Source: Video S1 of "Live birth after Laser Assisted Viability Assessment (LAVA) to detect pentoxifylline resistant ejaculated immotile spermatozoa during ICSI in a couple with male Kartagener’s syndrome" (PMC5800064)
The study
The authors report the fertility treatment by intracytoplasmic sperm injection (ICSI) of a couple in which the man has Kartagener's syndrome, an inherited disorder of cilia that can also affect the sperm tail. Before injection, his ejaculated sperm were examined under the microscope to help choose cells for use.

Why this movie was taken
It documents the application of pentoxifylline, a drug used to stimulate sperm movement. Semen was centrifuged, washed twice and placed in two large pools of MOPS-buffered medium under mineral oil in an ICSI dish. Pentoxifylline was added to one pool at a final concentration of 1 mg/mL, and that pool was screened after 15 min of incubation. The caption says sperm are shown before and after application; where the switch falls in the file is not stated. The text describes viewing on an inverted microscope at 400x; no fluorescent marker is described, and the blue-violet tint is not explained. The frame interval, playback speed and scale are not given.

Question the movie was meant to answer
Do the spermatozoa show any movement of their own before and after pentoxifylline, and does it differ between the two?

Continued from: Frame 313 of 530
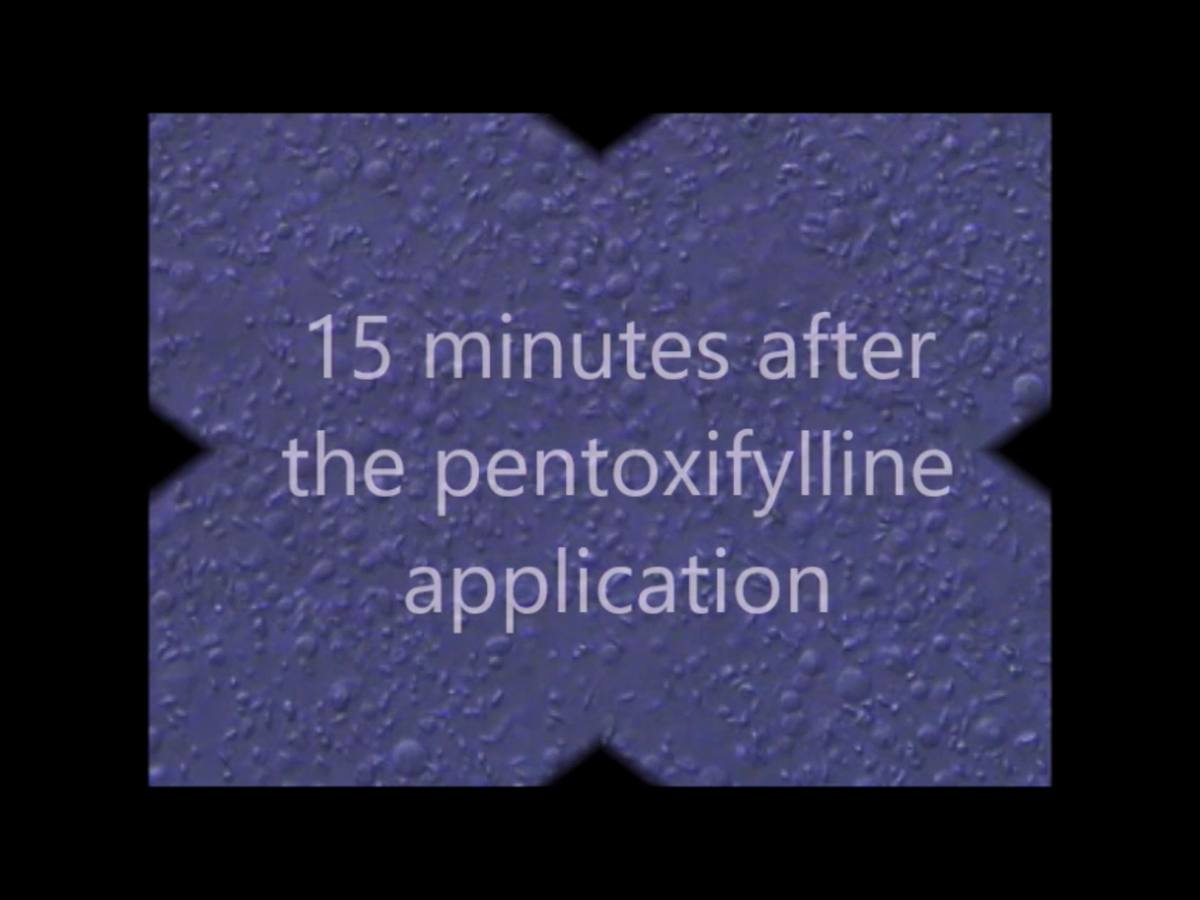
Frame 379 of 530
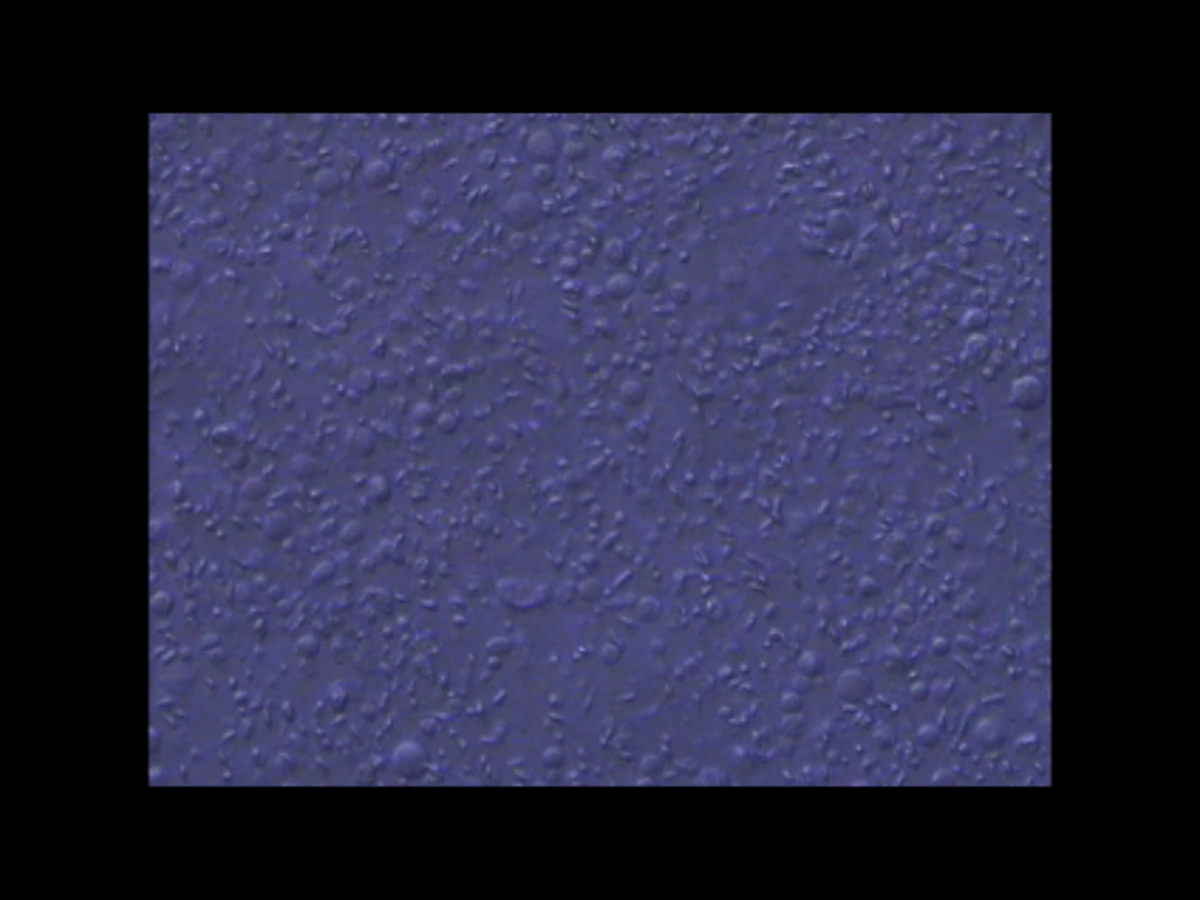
The drug-treated sperm, now fully in view, show no swimming or head rocking, so 15 minutes in pentoxifylline has not visibly roused them. Single heads in the open gaps keep their angles and most creep by less than a tenth of a head length, largely in one shared direction, as passive cells in slowly moving fluid would. The group gathered around the larger round body stays in place and does not quiver. With the title gone, this is the first useful test of the treated pool, and so far it matches the untreated baseline.

If cAMP did rise in living cells, its signal apparently ended at tails that could not turn it into a visible beat. That strengthens the case for a fault in the axoneme, but dead cells, low ATP or weak cAMP production could give the same result, and faint tail twitches would still be missed. For ICSI the practical cost is that movement, even a twitch, is a common sign that a sperm is alive, and no cell here visibly offers it.

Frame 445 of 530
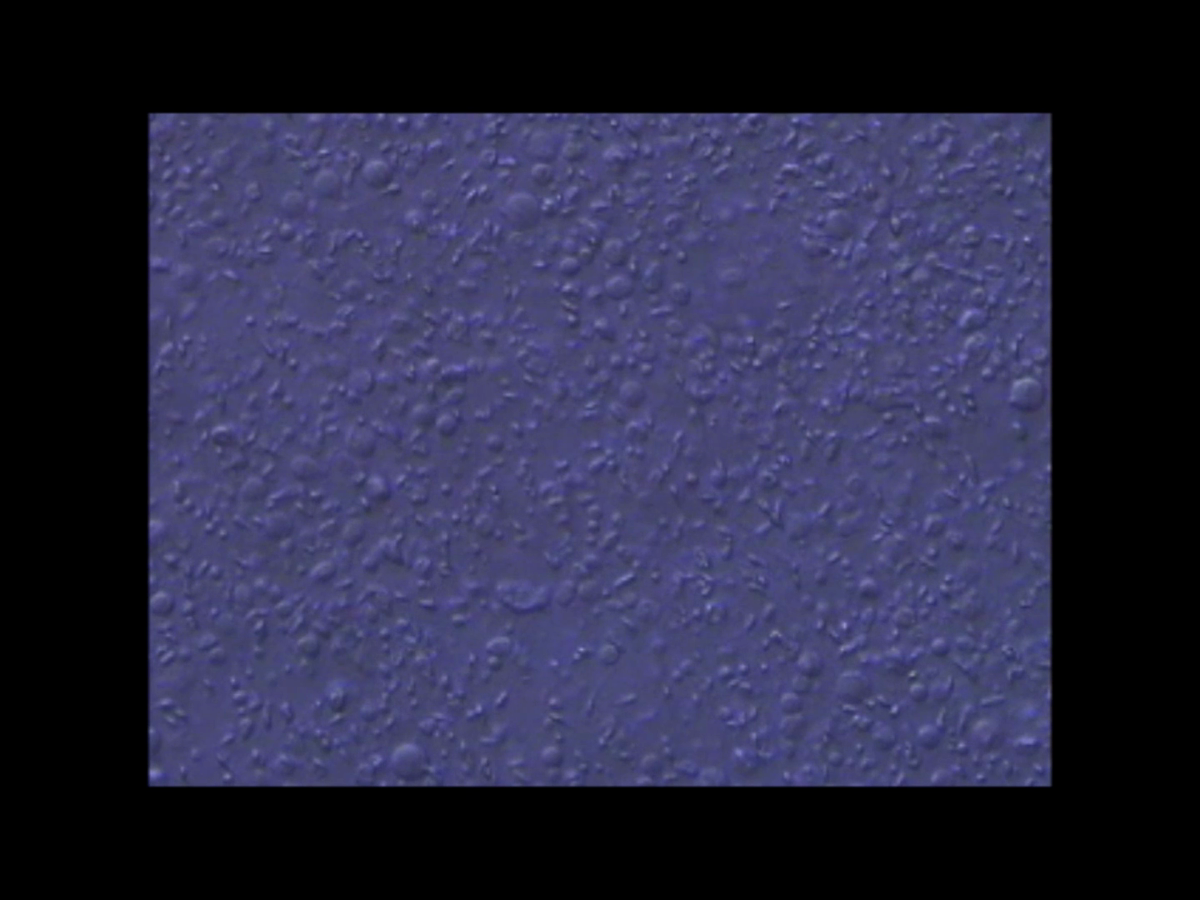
The drug-treated sperm still generate no detectable swimming or head rocking. Chains and single heads keep their angles beside the same neighbours, and the sperm around the larger round body stay in place. Most cells creep by about a tenth of a head length and the fastest by nearly half, mainly in the direction they were already drifting. Tailless round cells are carried the same way, so this is movement of the fluid rather than of tails.

This longer, unobstructed view makes a small responding minority in this field less likely. In mixed samples of living sperm, raised cAMP usually rouses some cells and not others; here, nobody visibly responds. Such uniformity suits a fault built into every axoneme, and such sperm need not be dead: in one man with primary ciliary dyskinesia, no sperm moved yet about 86% were alive (PMC7993943). Whether these are alive remains unknown, so widespread death or loss of ATP could explain the same stillness, and weak tail twitches could still be missed. So far the treated pool does not visibly differ from the untreated one.

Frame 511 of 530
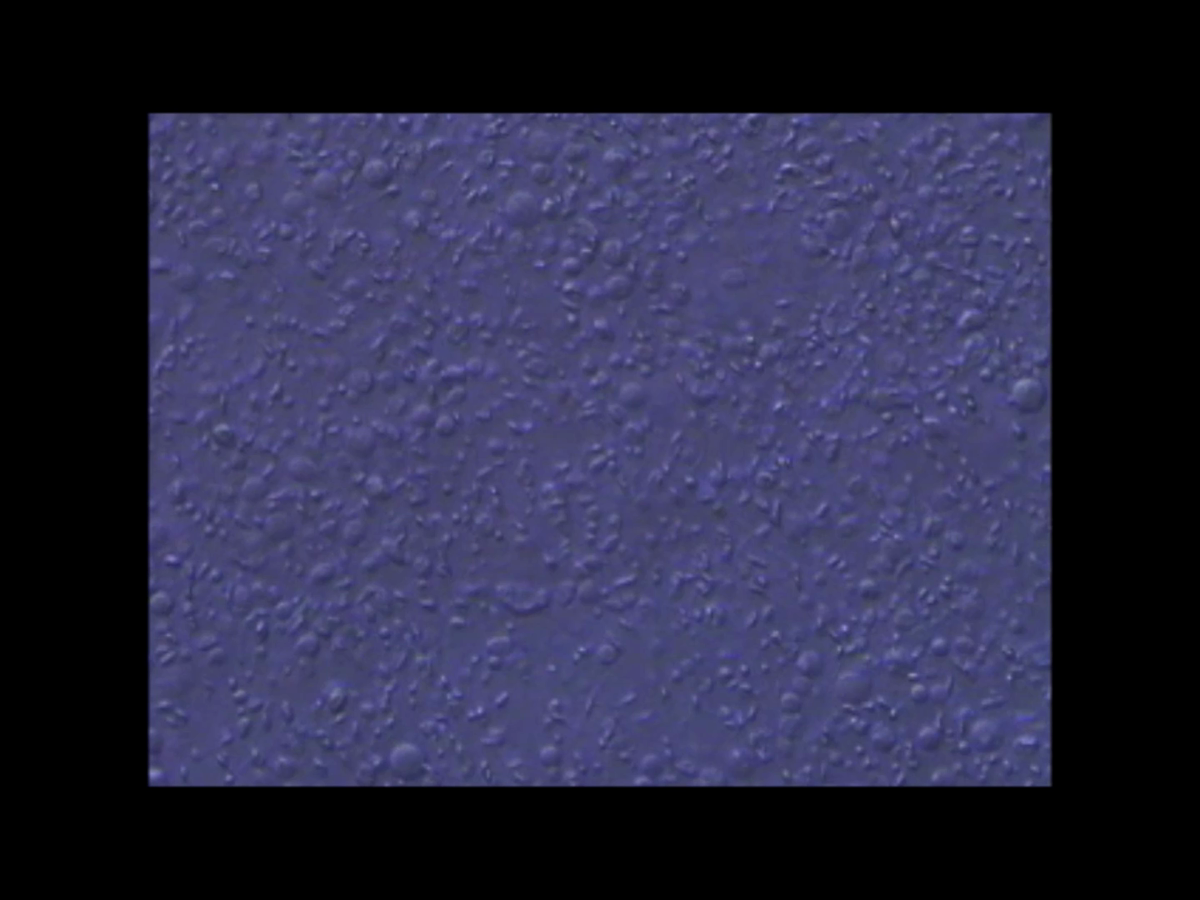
The drug-treated sperm remain without movement of their own almost to the end of the recording, so pentoxifylline has brought out no visible beating. Single heads and the chains between the round cells keep their angles and order; they continue the same slow shared creep as the tailless round cells and a larger curved body, probably one irregular cell, beside a clear patch. Some outlines soften slightly, but no head rocks and none swims into the gaps. Both pools therefore give the same answer: no detectable self-generated movement before or after the drug, with faint tail twitches still not excluded.

The simplest reading is that the block lies downstream of cAMP, in axonemes that cannot bend. The movie lacks a responsive control, such as a fertile man's sperm in the same drug, so it does not itself show that cAMP rose, and cell death or low ATP stays possible. ICSI bypasses swimming, but the injected sperm should be alive, and movement cannot identify such cells here.

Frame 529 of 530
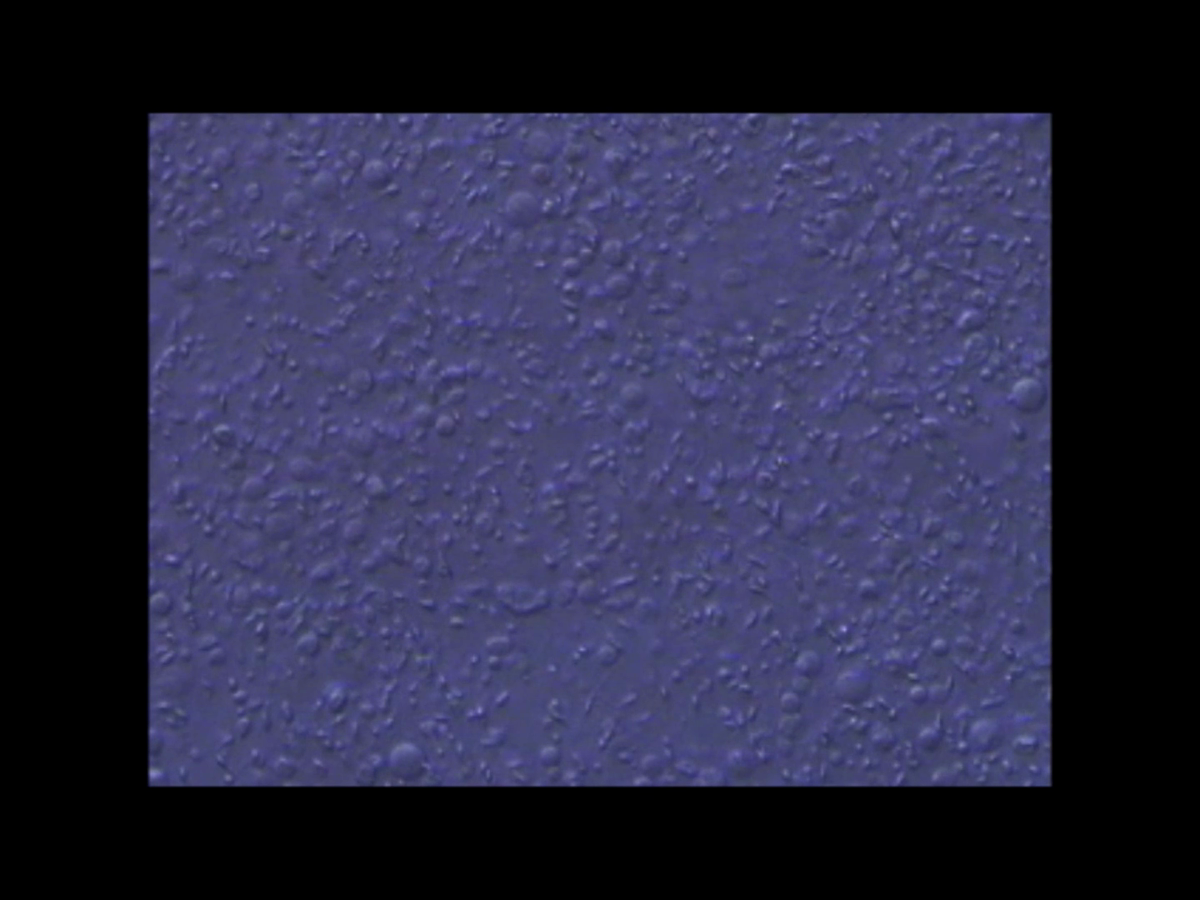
The drug-treated sperm end the recording as they began it, with no movement of their own: single heads and the chains between round cells keep their angles and order, and only a very slight creep is left to see over this short interval. No head rocks and no cell swims across the gaps. Pentoxifylline has therefore produced no visible difference from the untreated pool, and neither sample shows detectable movement of its own.

An inherited axoneme fault remains the likeliest explanation, since a stronger cAMP signal cannot make tails bend if their motor is incomplete. The stillness alone does not prove it, because dead or ATP-depleted sperm would look the same, and weak tail twitches could be missed.

Each pool appears here as a single field, so rare moving sperm elsewhere, or a response at another time, are not excluded. Finding living sperm for injection would need either such rare cells or a viability test that does not depend on movement.

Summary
A sperm tail bends when dynein arms use ATP to slide the axoneme's microtubule doublets. cAMP, acting through protein kinase A, promotes this beating. Pentoxifylline slows cAMP breakdown, so it can rouse living sperm with a usable motor but cannot supply missing motor parts.

In the untreated pool (frames 1 to about 210), no sperm swam or rocked its head. The cells only crept passively: most shifted by about a fifth of a head length in all, a few by nearly a whole one, mainly in one shared direction and together with tailless round cells. The title (about frames 210 to 325) marks the jump to a separate pool after 15 minutes in the drug. Treated sperm, in a new arrangement, behaved the same to frame 529: slow shared creep, here in a different direction, and no rocking.

The cells thus generated no visible movement in either state. An inherited axoneme fault is the likeliest explanation, but the movie shows neither the axoneme nor cAMP, ATP or viability, so dead or energy-depleted sperm remain possible. In the study's companion laser recording, a motionless, long-tailed sperm gradually curled its tail tip after a shot to it, which the caption takes as a sign of life; at least some of this man's sperm are therefore probably alive.

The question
No: I detected no self-generated movement before or after pentoxifylline, and no difference between the two. Frames 1 to 199 show the untreated sperm, and frames 379, 445, 511 and 529 the treated sperm; the title frames between add little. The slow drift in both is passive, because round cells share it.

The movie answers this clearly for swimming and head rocking in these fields: a rocking of about a fifteenth of a head length would have stood out among the heads followed. It answers only partly for movement of any kind. Most tails are unresolved, so weak twitching could be missed, and the real time between frames is unknown. Each pool appears as one field, so rare motile sperm elsewhere are not excluded. Why the sperm are still, and how many are alive, is not answered.

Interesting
Round cells of several sizes are common in both pools and seem more conspicuous in the treated field (frame 529 against 1 and 221). They may be immature germ cells shed early, which were the majority of round cells in one large series (PMC4794220), or leukocytes, suggesting inflammation. I am confident they are present, but unsure of their identity; the difference may reflect focus or settling. Peroxidase or CD45 staining, germ-cell markers and counts from many fields would test this.

Some treated sperm gather around a larger round body (frames 305 to 529) and hold their places there while many cells elsewhere creep. They could be attached, perhaps to a phagocyte, or merely settled together. Confidence in attachment is low; gentle flow, followed by CD45 labelling and electron microscopy, would distinguish these.

Few tails are visible beside many clear heads. Short or missing tails could accompany an axoneme defect, but thin tails are more likely just unresolved: in the more magnified companion recording, many sperm carry long tails. Tubulin staining would measure them, and electron microscopy could examine the dynein arms.

